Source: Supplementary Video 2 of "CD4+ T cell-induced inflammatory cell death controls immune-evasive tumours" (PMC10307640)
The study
The authors transfer tumour-specific CD4+ or CD8+ T cells into mice bearing transplanted melanomas and use intravital two-photon microscopy, among other methods, to study how these cells behave in tumour tissue.

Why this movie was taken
It shows transferred Pmel-1 CD8+ T cells (specific for the melanoma antigen gp100) at the invasive margin of an HCmel12 CRISPR-ctrl tumour (control-edited mouse melanoma line) in a living, anaesthetised mouse, 5 days after transfer. Left panel: 3D reconstruction with Venus-expressing CD8+ T cells in red and tagBFP-expressing tumour cells in blue. Right panel: the computed tumour outline, based on tagBFP, as a semitransparent grey surface, with T cell tracks drawn as tails covering up to the last 7.5 min; red tracks are in the stroma, magenta tracks inside the tumour. The right panel has no tracks at the first time point. The printed clock (minutes:seconds) runs from 00:00 to 13:18 over 20 frames. Scale bar 100 µm.

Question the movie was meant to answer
How do the transferred CD8+ T cells move in the stromal and tumoural areas of the invasive margin, and does their movement differ between the two?

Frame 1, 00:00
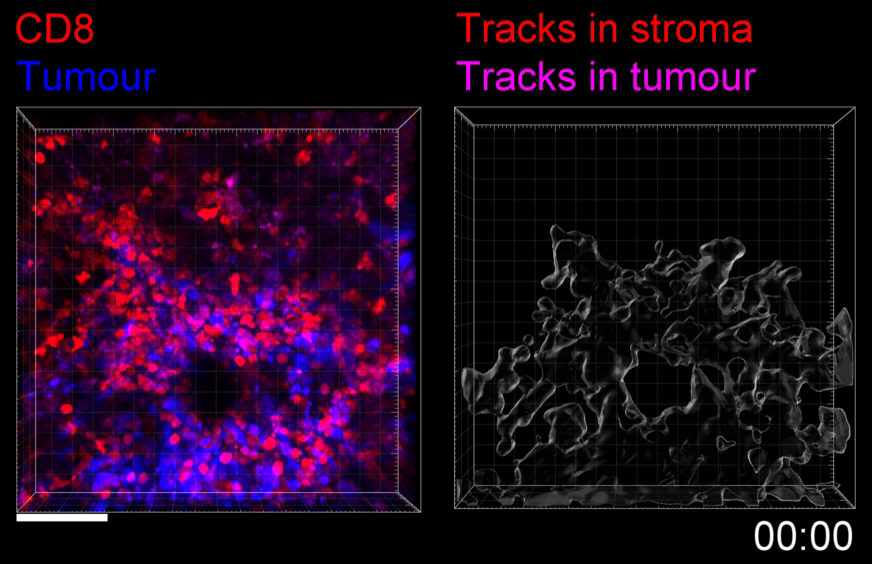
Venus-labelled Pmel-1 CD8+ T cells have already infiltrated this melanoma margin five days after transfer, crowding where tagBFP-expressing tumour cells meet the stroma and lying among the tumour cells themselves. Their T cell receptor recognises a gp100 peptide on MHC class I, so these cells can in principle engage melanoma cells directly, provided the tumour cells present it; the control-edited line should have that pathway intact. In other tissues, effector CD8+ T cells search by amoeboid crawling, driven by actin and myosin and guided by chemokines and matrix. Recognition of antigen raises calcium and strengthens integrin adhesion, which slows or stops the cell so that it can deliver perforin, granzymes and interferon-γ. The movie therefore tests whether T cells roam in the stroma but arrest within the tumour.

The tumour edge is ragged, with lobes and gaps in the computed outline, giving T cells a long interface. T cells in the stroma are sparser and some are elongated or irregular, as crawling cells often are, whereas many within the tumour look rounded and packed. Overlapping signals may be cells stacked in depth rather than true contacts. The round unlabelled gap within the tumour is probably a vessel or skin appendage. Shape alone cannot establish motility, and no tracks exist yet.

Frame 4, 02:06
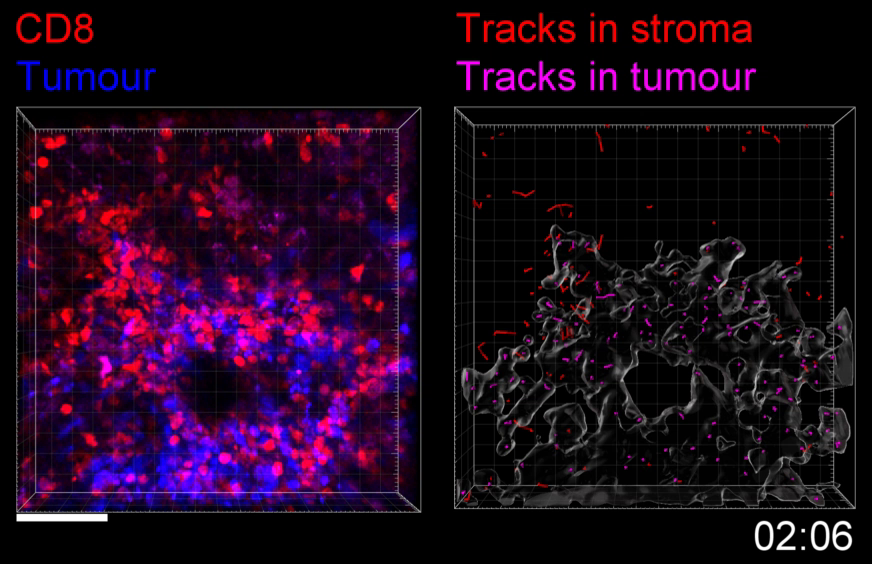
The T cells are already behaving differently on the two sides of the margin: several crawl through the stroma while most within the tumour barely move. Stromal tracks include straight or bent runs of roughly 20 µm after about two minutes, near 10 µm/min, within the range reported for crawling T cells in other tissues. They point in different directions, so tissue drift alone cannot explain them, and show no common heading toward the tumour. Most tumour tracks are dots or dashes of a few micrometres, as expected if antigen recognition and integrin adhesion hold T cells against melanoma cells; crowding could also slow them.

The split lies in a motile minority. Most stromal tails are short as well: about one in seven spans more than 12 µm, against about one in a hundred in the tumour. At least one T cell inside the ragged upper edge makes a longer, bent run, so tumour entry does not always mean arrest. An irregular cell with both Venus and tagBFP signal appears left of the round gap; overlap in depth or uptake of tumour material by a phagocyte could explain it.

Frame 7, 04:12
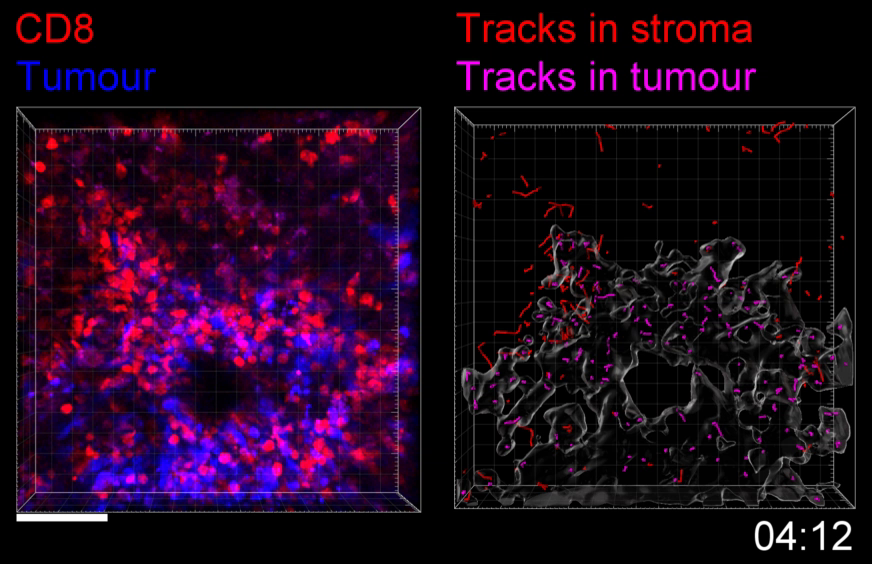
The T cells in the stroma keep crawling while most of those in the tumour stay confined, so the difference seen earlier persists. With about four minutes of history in the tails, tracks along the left flank and beside the upper-right lobe have grown to tens of micrometres, some bending sharply, and still share no heading. Most tumour tracks remain short dashes, and a rounded T cell at the upper rim of the unlabelled gap holds its place, as expected of sustained adhesion. A few tumour T cells do advance, including one below and to the right of the gap, so probably they are still searching or moving between targets.

Some stromal tails, such as a long one near the far border, have not lengthened: the cell may have stopped, left the volume or been lost by tracking. The cell with both signals left of the gap vanishes within one 42-second step. Tumour cells across the field stay in register and in focus at that step, so the cell probably moved out of view in depth; death is less likely, and a focal shift would have changed its neighbours too.

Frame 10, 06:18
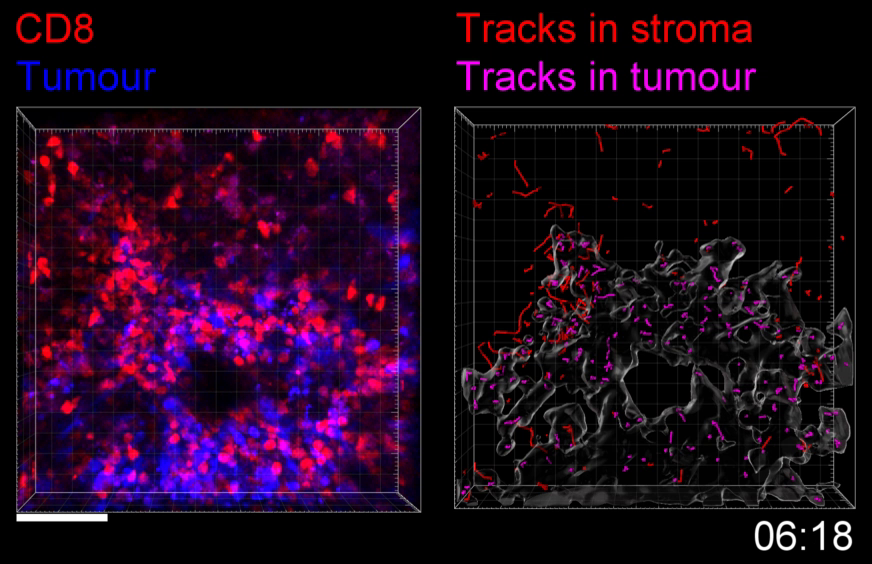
CD8+ T cells keep crawling through the stroma, and their paths look more like a search than a march toward the tumour. At the far stromal border, a sharply turning track now spans several tens of micrometres, although adjoining tails may overlap there, and another on the left has lengthened nearly straight. Such runs and turns probably reflect changing actin-driven fronts following matrix or local cues. In mid-stroma, bright T cells appear with new short tails, so they probably entered from another depth; those tails show late tracking, not arrest.

Within the tumour, most T cells remain confined. The round T cell on the gap's rim has held its place, as has one at the centre of a ring of T cells left of the gap, fitting lasting contacts or tight packing. An elongated T cell on the ring's gap side instead slides about 11 µm along the gap, so neighbours in one cluster can differ in mobility.

One T cell probably enters the tumour: in a lower-left recess a bent stromal path ends at 05:36, and at 06:18 a tumour-classified tail starts about 10 µm ahead on the same heading. The crossing depends on where the computed outline lies.

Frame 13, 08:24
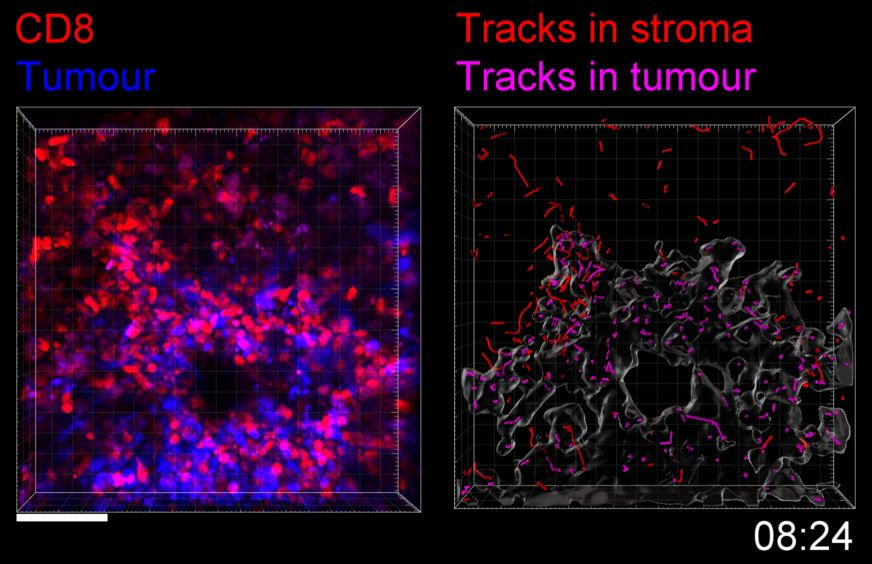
The T cells keep to the same division, yet some inside the tumour now break their confinement. Below and to the right of the gap, a tumour T cell that had stayed near one point since about 04:12 stretches out and runs about 30 µm in two 42-second steps, roughly 20 µm/min. That is fast, since T cells in lymph nodes average just over 10 µm/min (PMC4865483). The Venus signal elongates along the path and a bright T cell then appears near its far end, so a real burst is likelier than a false link between two cells.

In a recess of the lower-left tumour, a stroma-classified T cell adds about 24 µm over two minutes, a normal crawling pace, probably along a gap free of tumour cells. Its neighbour that apparently entered the tumour crawls about 18 µm farther by 07:42 and then nearly stops, so arrest need not follow at the border.

At the far stromal border, paths now form a near-loop, consistent with a T cell doubling back to search locally. Round T cells still hold on the gap's rim and at the centre of the ring to its left. The ring's elongated member slides on and fades while its neighbours keep their brightness, so that cell probably moved away or out in depth.

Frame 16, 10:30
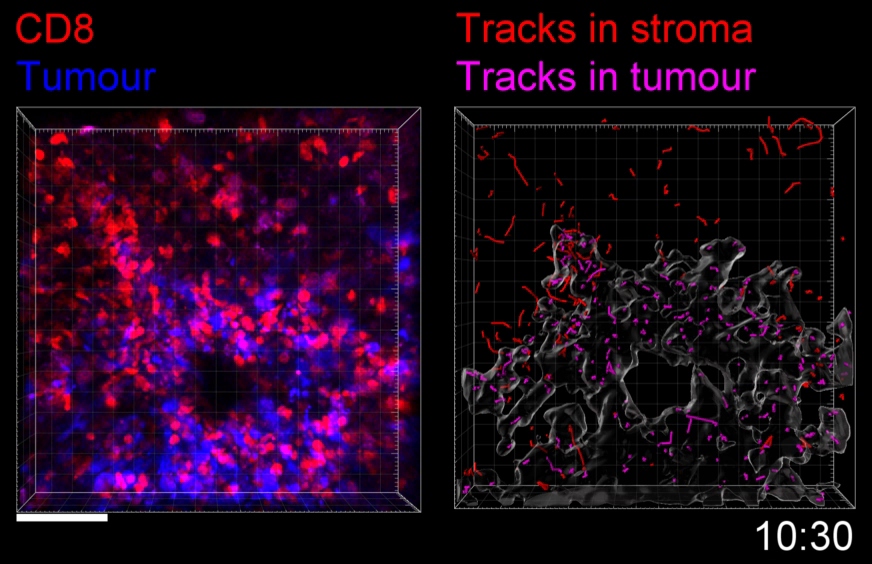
The stromal T cells keep crawling in bouts, while most T cells inside the tumour remain confined. On the left flank, new or lengthened curved paths reach roughly 20–25 µm, consistent with normal crawling. At the far stromal border, bright T cells come into view and a new tail runs nearly parallel to one beside the looping path. The two were laid down minutes apart, so shared matrix guiding separate cells explains their alignment better than one tissue shift.

Stroma does not guarantee motion: three bright T cells in the corner to the left hold their positions, though one becomes rounder. They may be pausing or anchored by adhesion, so arrest need not mean contact with melanoma cells.

The fast tumour T cell below the gap probably turns: close to the end of its straight run a tail sets off at nearly a right angle, gaining about 13 µm by 09:48 as a T cell there elongates the same way, then stops by 10:30. T cells on the gap's rim stay put, while those in the upper-left lobe rearrange, which fits uneven antigen contact or packing. In the lower left, the apparently entering T cell's tail passes back to stromal classification at 09:06, so it may have only skirted the tumour edge.

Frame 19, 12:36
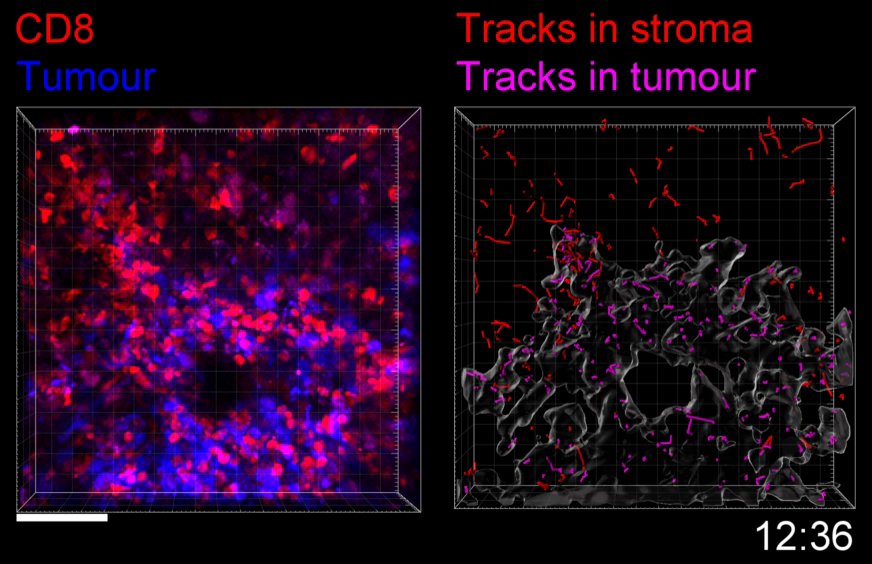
The T cells keep the same division of behaviour, with stromal cells exploring in short bouts and most tumour cells confined. New bent paths of roughly 15–20 µm appear above the upper-left lobe and on the left flank. The loop at the far stromal border has opened because its oldest positions have passed the 7.5-min limit. Its shortening from one end supports a single T cell that doubled back. The path in the lower-left recess shortens for the same reason. A tumour-classified tail that began at its end has gained only about 11 µm since 09:06, near 3 µm/min against about 11 µm/min in the recess. If this is the same cell, it slowed sharply on reaching tumour cells; it could also be a slow neighbour that was already there.

T cells on the gap's rim still hold their places. At the base of the upper-left lobe, an elongated T cell becomes compact and teardrop-shaped with little displacement, suggesting that its cortex remodels while adhesion or crowding holds it, although a second cell overlapping in depth could look similar. Arrest is not absolute: near the upper tumour edge, one tumour track reaches about 25 µm. The three bright stromal cells in the corner also remain in place.

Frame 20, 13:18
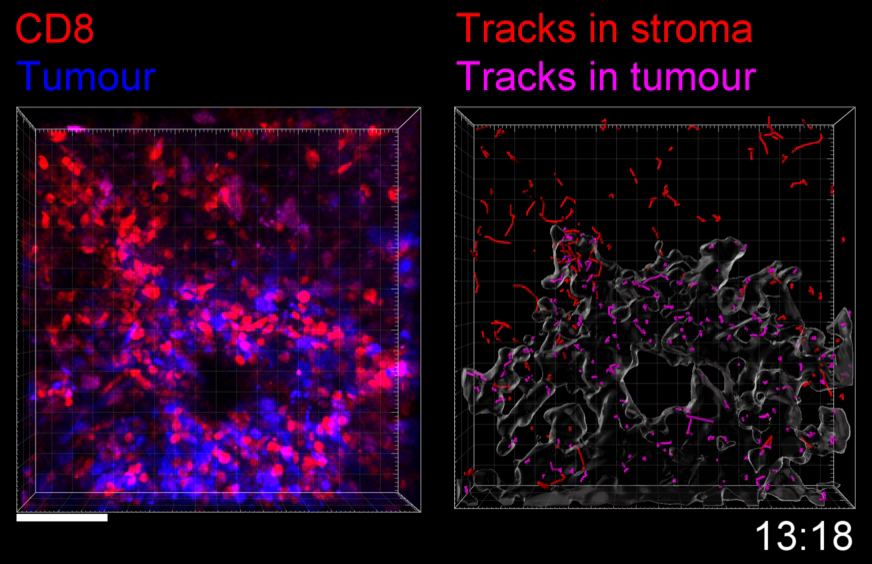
The T cells end the movie with the same split: some stromal cells keep moving, while most tumour cells hold still. In the stroma, an elongated T cell near the far border sits about 10 µm closer to the tumour than 42 seconds earlier. It has been advancing along its long axis for several frames, about 24 µm since 09:48, and a short tail there lengthens the same way, so this is probably one crawling cell. In the far left corner, one T cell keeps its place, another shifts by several micrometres and a third now looks double, so pauses in the stroma can end.

The T cell on the gap's rim has not moved measurably in 13 minutes, and the compact one at the base of the upper-left lobe stays put. Tumour cells shift together by about 2–3 µm in this step, so displacements that small should not be read as crawling. Tails barely change overall. The movie supports patchy confinement inside the tumour against bouts of search outside. Antigen-driven adhesion is a likely cause, but crowding remains possible, and neither antigen recognition nor killing is shown here.

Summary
Gp100-specific CD8+ T cells probably search by actin-driven crawling. In other work, antigen recognition on MHC class I strengthens integrin adhesion and can arrest such cells for killing or cytokine release. Five days after transfer, these T cells already fill the melanoma margin (00:00), crowding among tumour cells and lying more sparsely in most of the stroma. By 02:06 several stromal T cells had crawled about 20 µm, near 10 µm/min, while most tumour T cells had moved only a few micrometres.

The split persisted at 04:12. By 08:24 stromal paths included straight runs, bends and a near-loop, with no shared heading toward the tumour. Tumour T cells stayed mostly confined through 13:18, including one on the gap's rim that never moved measurably. Neither side was uniform: many stromal T cells barely moved, and a few tumour T cells broke away, one probably running about 30 µm in 84 seconds before 07:42 and then turning. Antigen recognition and killing were not visible.

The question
Partly answered. A larger share of stromal CD8+ T cells make long, turning runs, whereas most tumour T cells make short displacements. From 08:24 onward about a quarter of stromal tails span more than 12 µm, against about a tenth of tumour tails; typical tails differ less, roughly 5–6 against 4 µm. The tracks at 04:12, 08:24 and 10:30 show this best, and 13:18 shows that it lasts. These are projected tail spans from one field over 13 minutes, not speeds.

Late or broken tracks, overlapping tails and linking errors add uncertainty, and the fixed outline may misassign cells near the edge. In the companion movie of Jak1-deficient tumours, about 40% of tails exceed 12 µm in both stroma and tumour. That movie is sampled more slowly and is somewhat less crowded, but it suggests that confinement depends on how tumour cells respond to interferon, possibly through antigen display. Neither movie separates antigen from crowding or matrix; antigen-loss tumours or non-specific T cells would be needed.

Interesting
First, stromal T cells seem to search locally rather than home to the tumour: paths point in many directions and one appears to double back (08:24–13:18). In human ovarian and lung tumours, collagen guides CD8+ T cells, and some in ovarian stroma move back and forth; there, unlike here, T cells moved faster in tumour islets than in stroma (PMC4600956). I am moderately sure; turning angles and heading bias measured alongside collagen imaging, with chemokine-receptor blockade, would test it.

Second, T cells may slow only after entering the tumour. In the lower left, one path passed from stroma to tumour at 06:18, ran about 18 µm and stalled, then was reclassified as stroma at 09:06. Another crawled at about 11 µm/min in a recess (06:18–08:24), and the tumour tail beginning at its end advanced near 3 µm/min. Recesses could act as corridors. I am fairly unsure, given the outline's limits; following single cells across the border with a calcium reporter would help.

Third, patches with both Venus and tagBFP signal lie in the stroma beyond the outline (for example 13:18). They could be phagocytes carrying tumour material, scattered melanoma cells near T cells, overlap in depth or autofluorescence. My confidence is low; single optical sections, spectral controls and a myeloid reporter would separate these.

